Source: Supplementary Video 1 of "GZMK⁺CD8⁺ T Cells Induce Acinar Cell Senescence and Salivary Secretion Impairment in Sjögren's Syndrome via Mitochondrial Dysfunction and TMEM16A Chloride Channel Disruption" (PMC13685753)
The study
The authors ask how CD8+ T cells that make the protease granzyme K (GZMK) affect salivary gland acinar cells in Sjögren's syndrome. They use patient labial gland tissue, a mouse model and SMG-C6 cells, a rat submandibular gland acinar cell line.

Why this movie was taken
It accompanies the measurements of chloride (Cl-) movement across the membrane of single living SMG-C6 cells by non-invasive micro-test technology. It is a single transmitted-light microscope view with no fluorescent marker. Printed labels point to a "Living Single Cell" and to the "Cl- Flux Microsensor", a Cl--selective microelectrode entering from the right. In the methods, the electrode is positioned 5 µm from the cell surface and flux is recorded for 5 min per cell, with readings every 6 s. The experiment compared control, recombinant GZMK-treated and TMEM16A (chloride channel)-overexpressing cells; which group is filmed is not stated. No clock or scale bar is visible in the frames seen, and playback speed is not stated.

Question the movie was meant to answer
How is the microsensor placed and used relative to a single living cell when Cl- flux is measured?

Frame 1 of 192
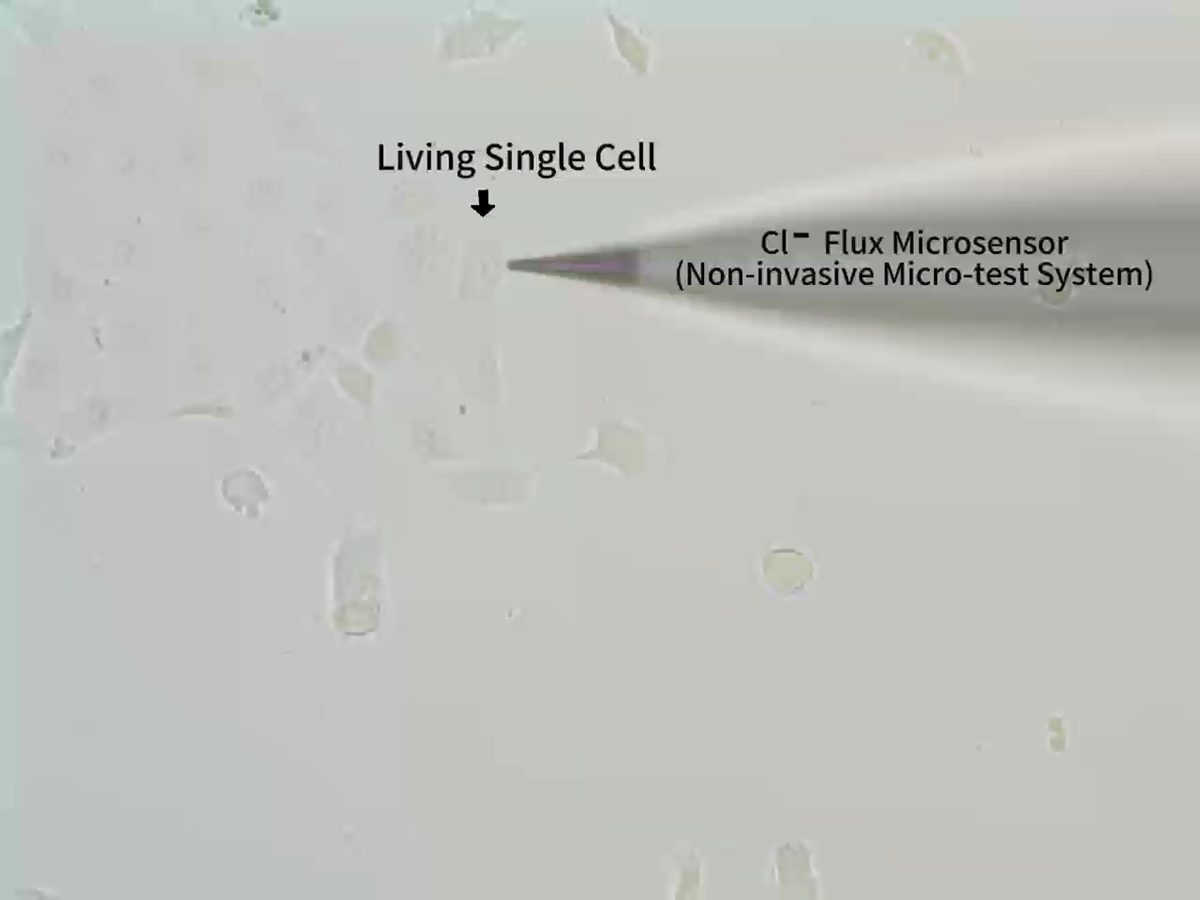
SMG-C6 cells derive from salivary acinar cells, which drive fluid secretion by moving Cl-. In intact glands, the cotransporter NKCC1 loads Cl- across the basolateral membrane, and a rise in Ca2+ opens TMEM16A at the apical membrane. Cl- leaves into the lumen, Na+ follows between the cells, and water follows by osmosis, largely through aquaporin-5. The study asks whether GZMK disturbs this Cl- step. Net Cl- movement across the membrane leaves a small concentration gradient in the fluid just outside the cell, which the microsensor can read without piercing it. The darker plug in its tip is probably the Cl--selective ion exchanger. The reading is a net flux, so by itself it cannot single out TMEM16A.

Here the labelled cell lies thin and spread at the edge of a patch of flattened, adherent cells, with its free side facing open medium. The sensor tip stops just beside that side, with no visible dent or retraction of the cell, which fits a non-contact recording position, although without a scale bar the 5 µm gap cannot be checked. Nearby cells are spread, spindle-shaped or rounded; rounded ones may be loosely attached, dividing or dying. Brightfield contrast shows shape only, so the direction and size of Cl- flux remain invisible.

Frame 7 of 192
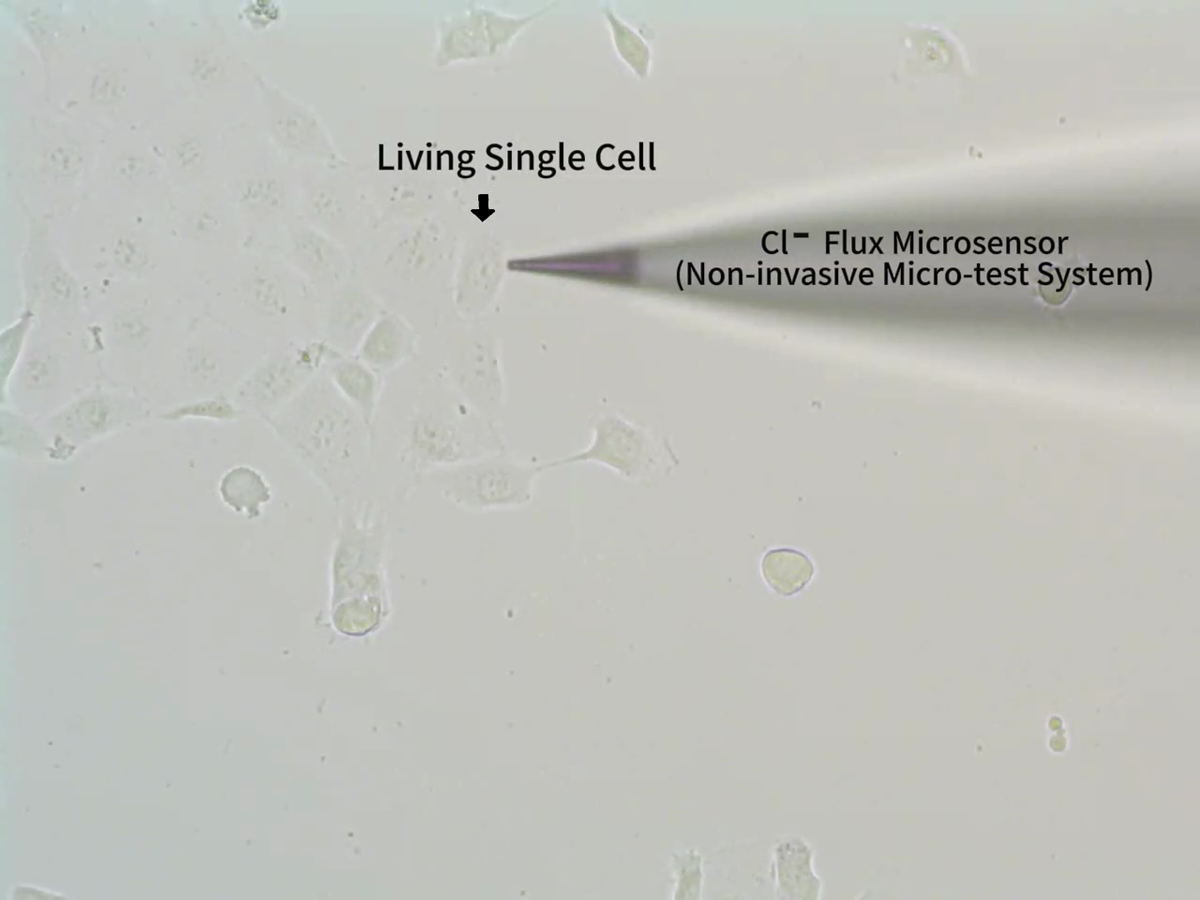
The cells did not visibly move or change shape in this interval, and the sensor tip stays beside the labelled cell. The finer detail comes from the video image sharpening everywhere at once, so it is not a cell response.

That detail does show cell state. The labelled cell keeps a smooth, spread outline with a visible nucleus and no blebs or shrinkage, which fits an intact cell, though shape alone cannot prove viability. It borders a sheet of flat cells with nuclei and dark spots that are probably nucleoli, so "single cell" means one cell is targeted, not that it is isolated. Neighbours may add to the local Cl- background. No acinus or lumen is visible, so the sensor probably samples mixed membrane rather than a defined apical surface.

Below, a thin process links two cells, possibly a retraction fibre or a leftover division bridge; it became resolvable here and was not seen forming.

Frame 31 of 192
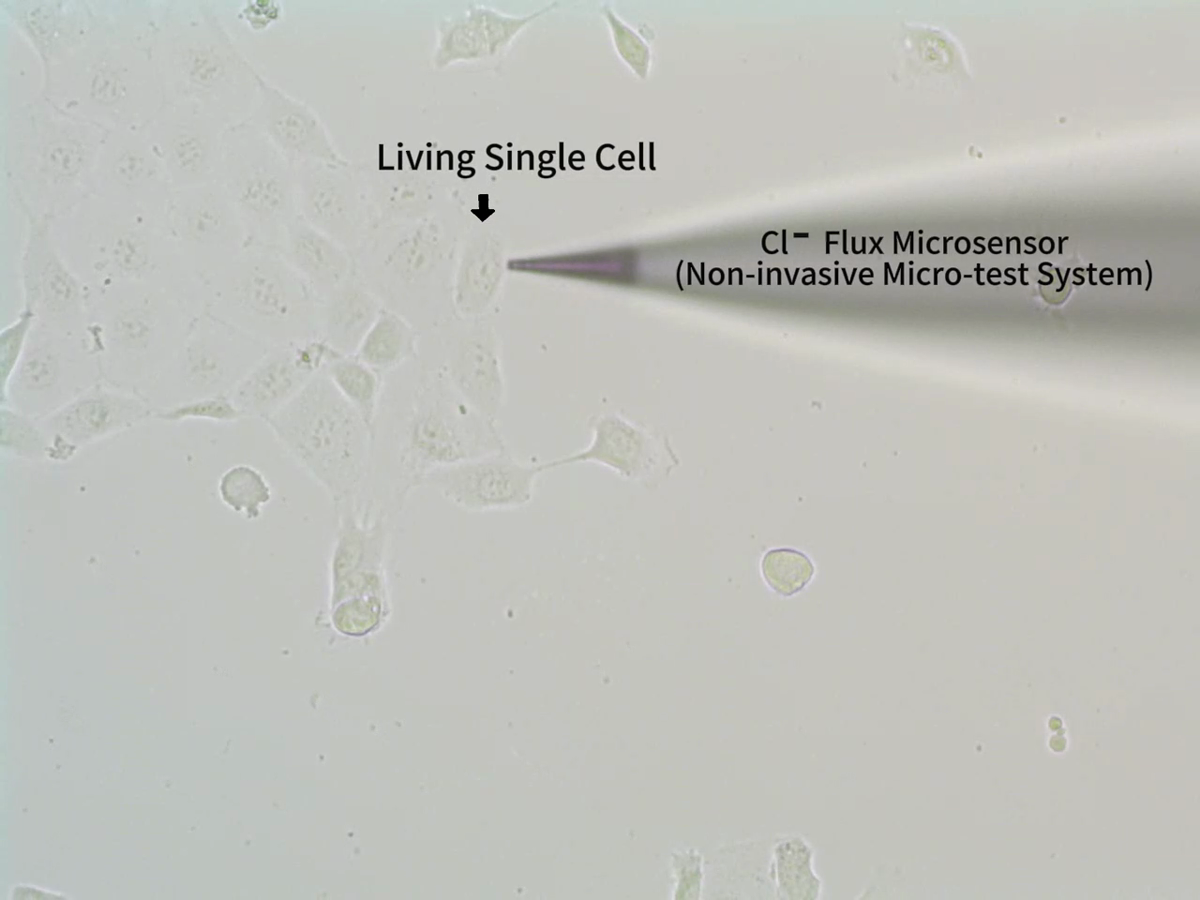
The labelled cell holds its shape over this interval, with the same smooth outline, nucleus and contact with its neighbours. A secretory cell that loses Cl- together with K+ also loses water and shrinks, and salivary acinar cells do this when strongly stimulated. The steady outline therefore gives no sign of a large, unbalanced salt loss, but a small flux, or one matched by Cl- uptake through NKCC1, would look the same. Cell height is also not visible here.

Only the medium is clearly moving: loose particles beyond the sheet drift slowly, most of them toward it and by up to about a fifth of the labelled cell's width, while the attached cells stay fixed. Such slow flow would probably distort the cell's Cl- gradient little, because Cl- diffuses across a few micrometres in milliseconds.

The sensor tip keeps its place beside the cell. This type of measurement compares the ion at two points a known distance apart and converts the difference to flux by Fick's law (PMC12035745), but no such step is visible yet. The lumpy rounded cell below the sheet shows no active blebbing, though with unknown playback speed slow blebbing remains possible.

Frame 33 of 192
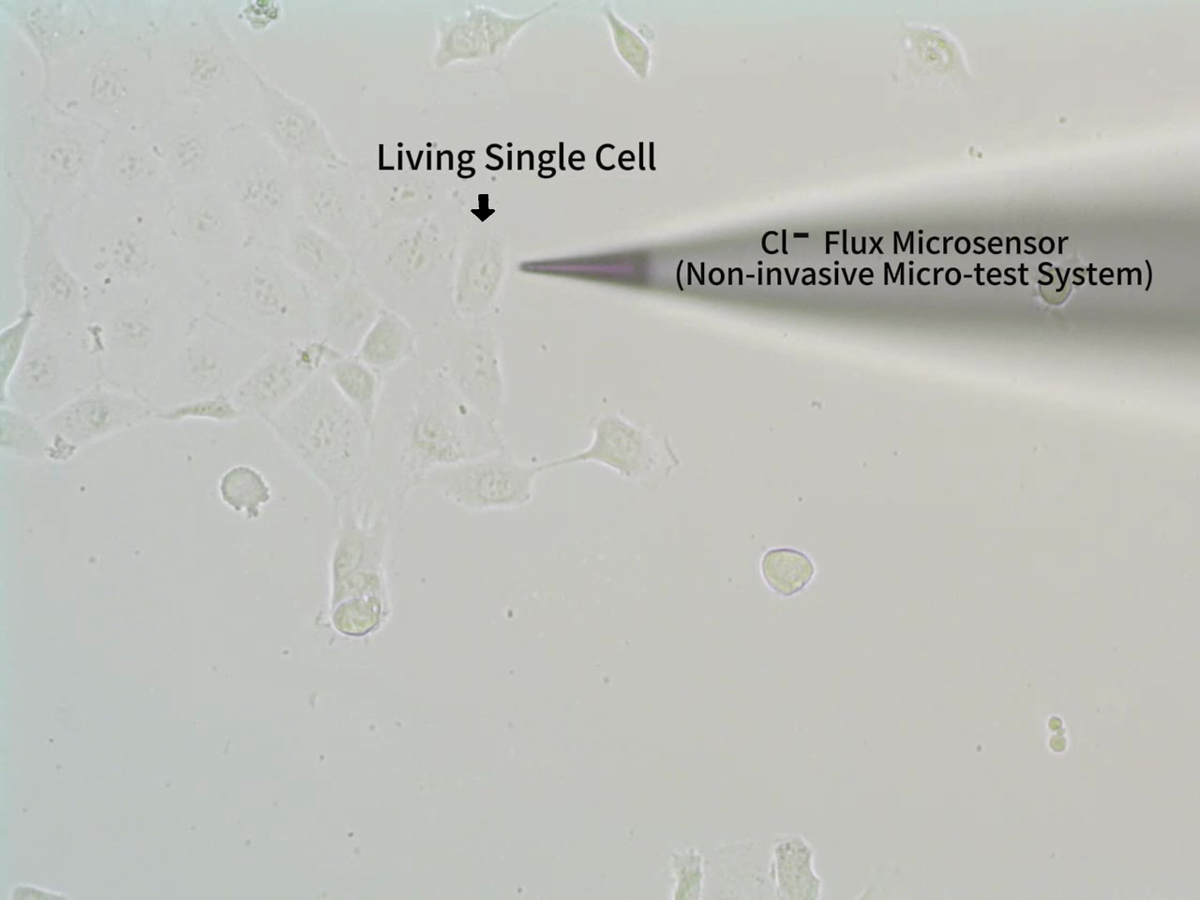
The labelled cell now has its surrounding Cl- sampled farther out: the sensor tip withdraws from its free edge by roughly a quarter of the cell's width, while the cell and its neighbours stay still. This is probably the near-to-far step that I had not yet seen at frame 31, although one withdrawal cannot rule out simple repositioning.

If the cell is releasing net Cl-, the fluid close to its membrane should hold slightly more Cl- than the fluid at the new position; net uptake would reverse that difference. Cl- diffuses across about 10 µm in tens of milliseconds, so the gradient should recover quickly after the tip stirs the medium.

The cell edge does not follow the tip, and no membrane strand stretches between them. That strengthens the case for non-contact recording, making a seal or firm adhesion unlikely. The flux itself remains invisible.

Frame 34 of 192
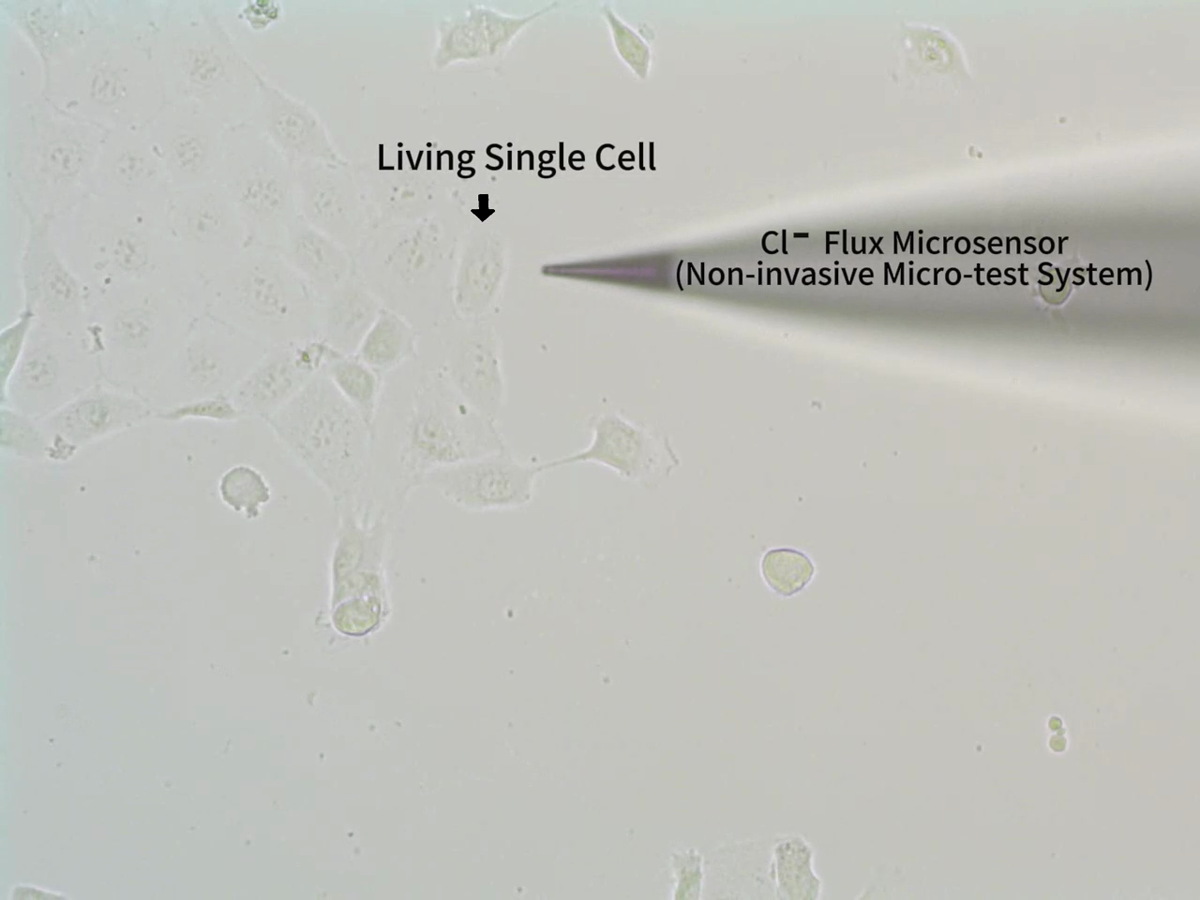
The labelled cell stays spread and still while its Cl- is sampled still farther away. The sensor tip retreats by about another half cell width, roughly along its own axis, so the gap to the cell's free edge about doubles. Frame 33 therefore caught this withdrawal partway and was not the far point I took it for. Whether the tip has stopped now is not yet clear.

Any Cl- difference the cell makes fades with distance as ions spread into the medium, so a far reading mostly reports the bulk. Because media usually hold around 100 mM Cl-, the cell's contribution is probably a tiny change on a large background, and a longer step would make it easier to detect. With distance, though, neighbours in the sheet contribute a larger share.

The moving tip drags fluid past the cell, which could in principle trigger a Ca2+ rise and open TMEM16A. The unchanged outline shows no mechanical disturbance but cannot exclude that.

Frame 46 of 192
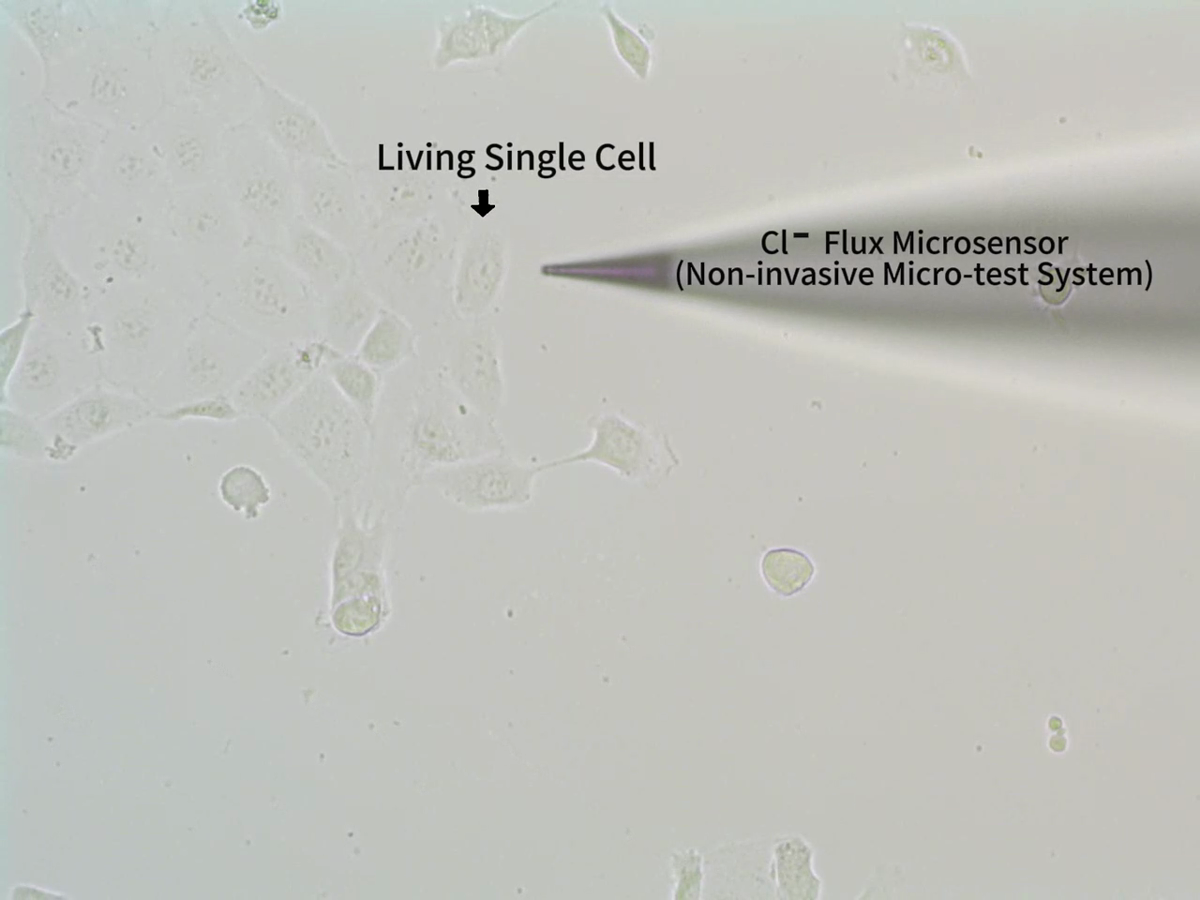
The labelled cell stays spread and unchanged while the sensor holds still at the farther position. This answers the question left open at frame 34: the withdrawal had already ended there, so the move was a quick step followed by a pause. That pattern fits a near-to-far measurement, though only a return to the near point would show that it is a repeating cycle. A pause is useful because stirred fluid must settle and an ion-exchanger electrode needs time to reach a stable voltage, usually longer than Cl- takes to rebuild its gradient by diffusion.

The cell shows no delayed shrinkage or edge retraction after the step. Rounded cells nearby, probably the most weakly attached, also keep their places, so any flow from the tip was too gentle to dislodge them. With playback speed unknown, a slower volume response could still follow, and a brief Ca2+ rise would be invisible here.

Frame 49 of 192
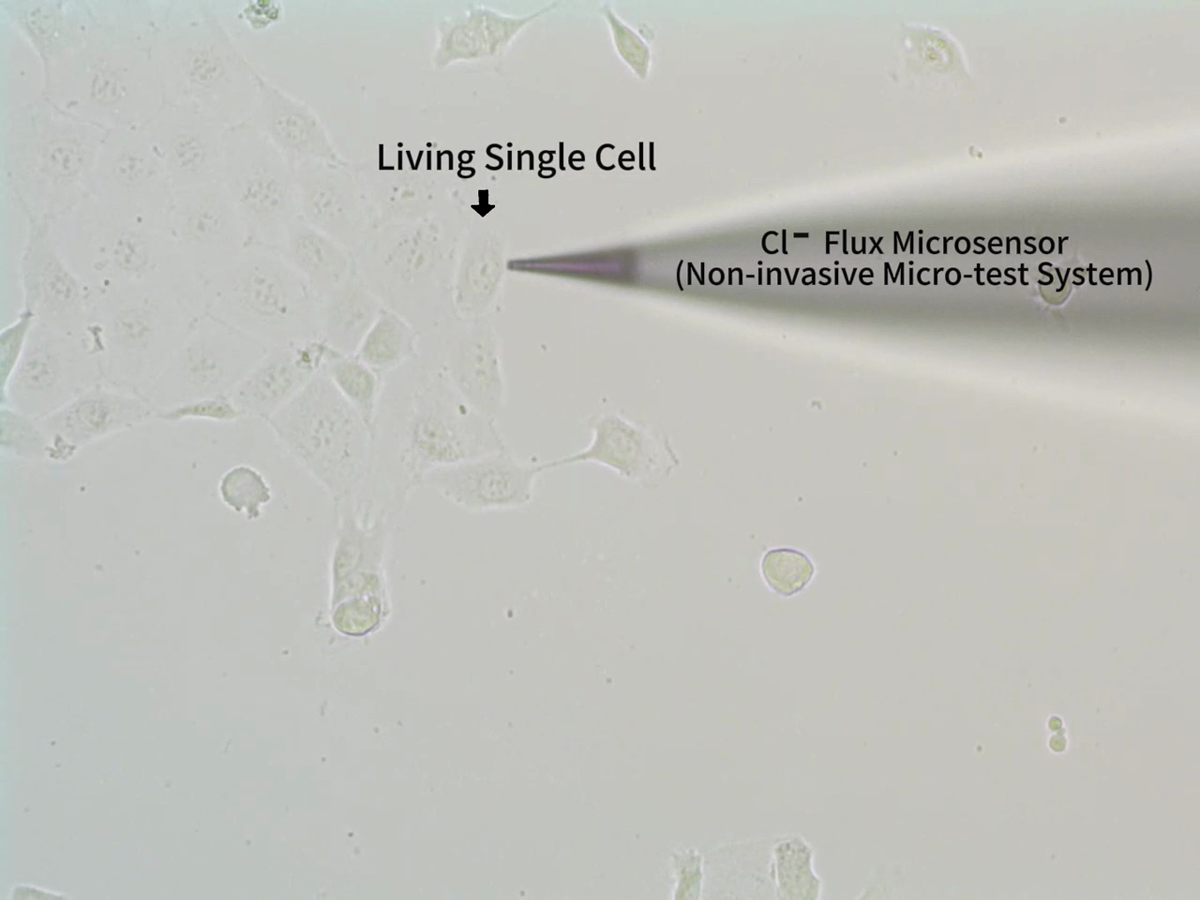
The labelled cell is shown with the sensor tip beside its free edge again, but no approach was recorded. The tip holds at the far point through frame 48 and in the next frame is exactly where it began. In that same frame the loose particles, which had been drifting slowly toward the sheet, jump back by up to nearly half a cell width to about their first positions, and a rounded cell that had shifted very slightly goes back too. Cells, free particles and the sensor would not all reset together, so the clip has almost certainly restarted. The return I was waiting for at frame 46 is therefore not shown, and one withdrawal is the only sensor movement recorded.

That withdrawal still fits a two-point flux measurement, in which the ion is read at two places a known distance apart (PMC12035745). A real return would matter because the cell's Cl- signal is probably smaller than the slow voltage drift of an ion-exchanger electrode, and alternating near and far readings let that drift largely cancel. How the cell responds to an approaching tip was not filmed, so mechanical gentleness is supported only for the withdrawal. A brief Ca2+ or TMEM16A response would remain unseen.

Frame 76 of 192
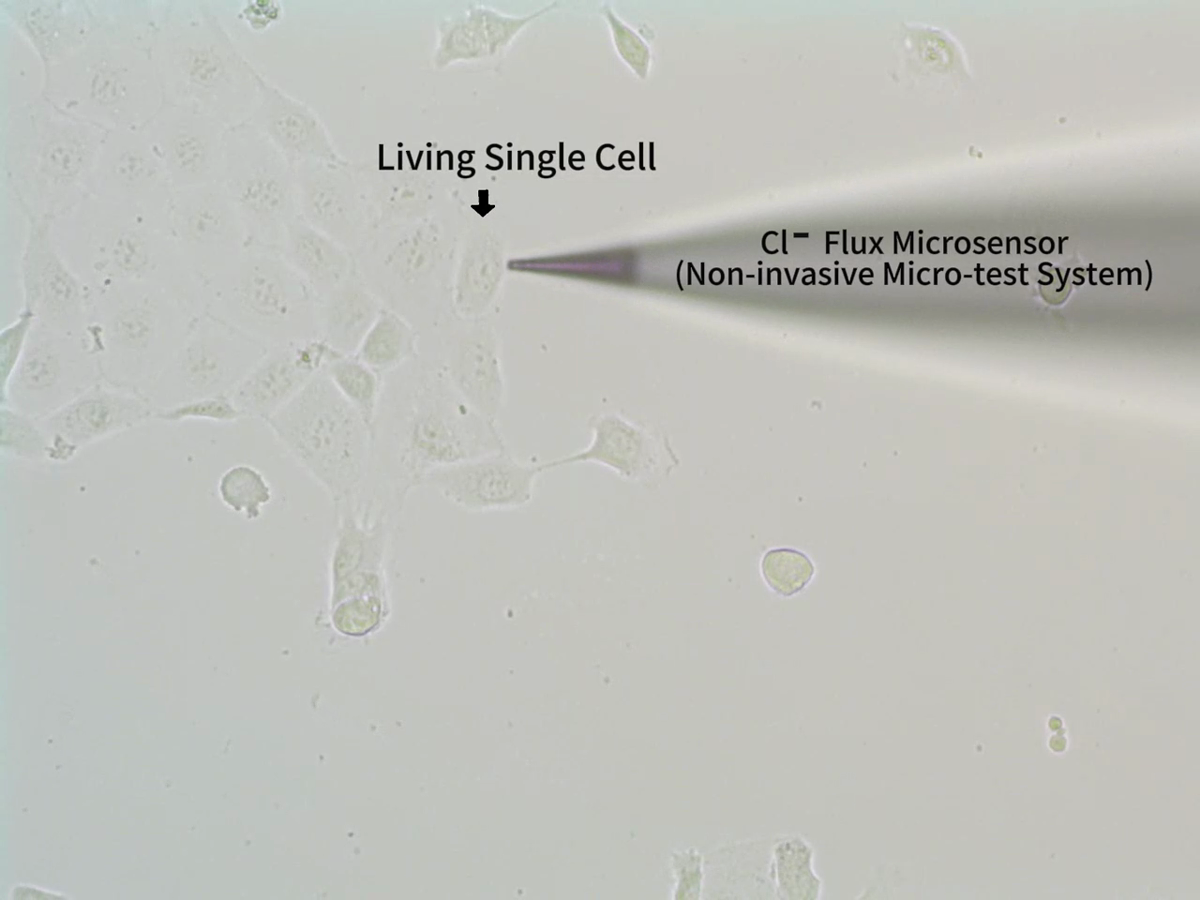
The labelled cell stays spread and intact beside the sensor tip, but this stretch adds no new moment of its physiology. The loose particles retrace the same wandering paths as in the opening frames, and free particles jostled by diffusion and slow flow would not repeat themselves. The interval is therefore a replay of the first near hold, and the unchanged cell here is the same observation seen twice.

That near hold lasts at least 32 frames and the far one at least 15. The start of the first and the end of the second are cut off, so their true lengths and any regular cycle cannot be measured.

Comparing near and far readings taken at different moments assumes that the cell's net Cl- transport stays roughly steady between them. The unchanged outline is compatible with that, but channel activity can rise and fall without visible shrinkage, especially if NKCC1 replaces the lost Cl-. No neighbour, including the pair joined by the thin process, changes shape or contact in the recorded stretch.

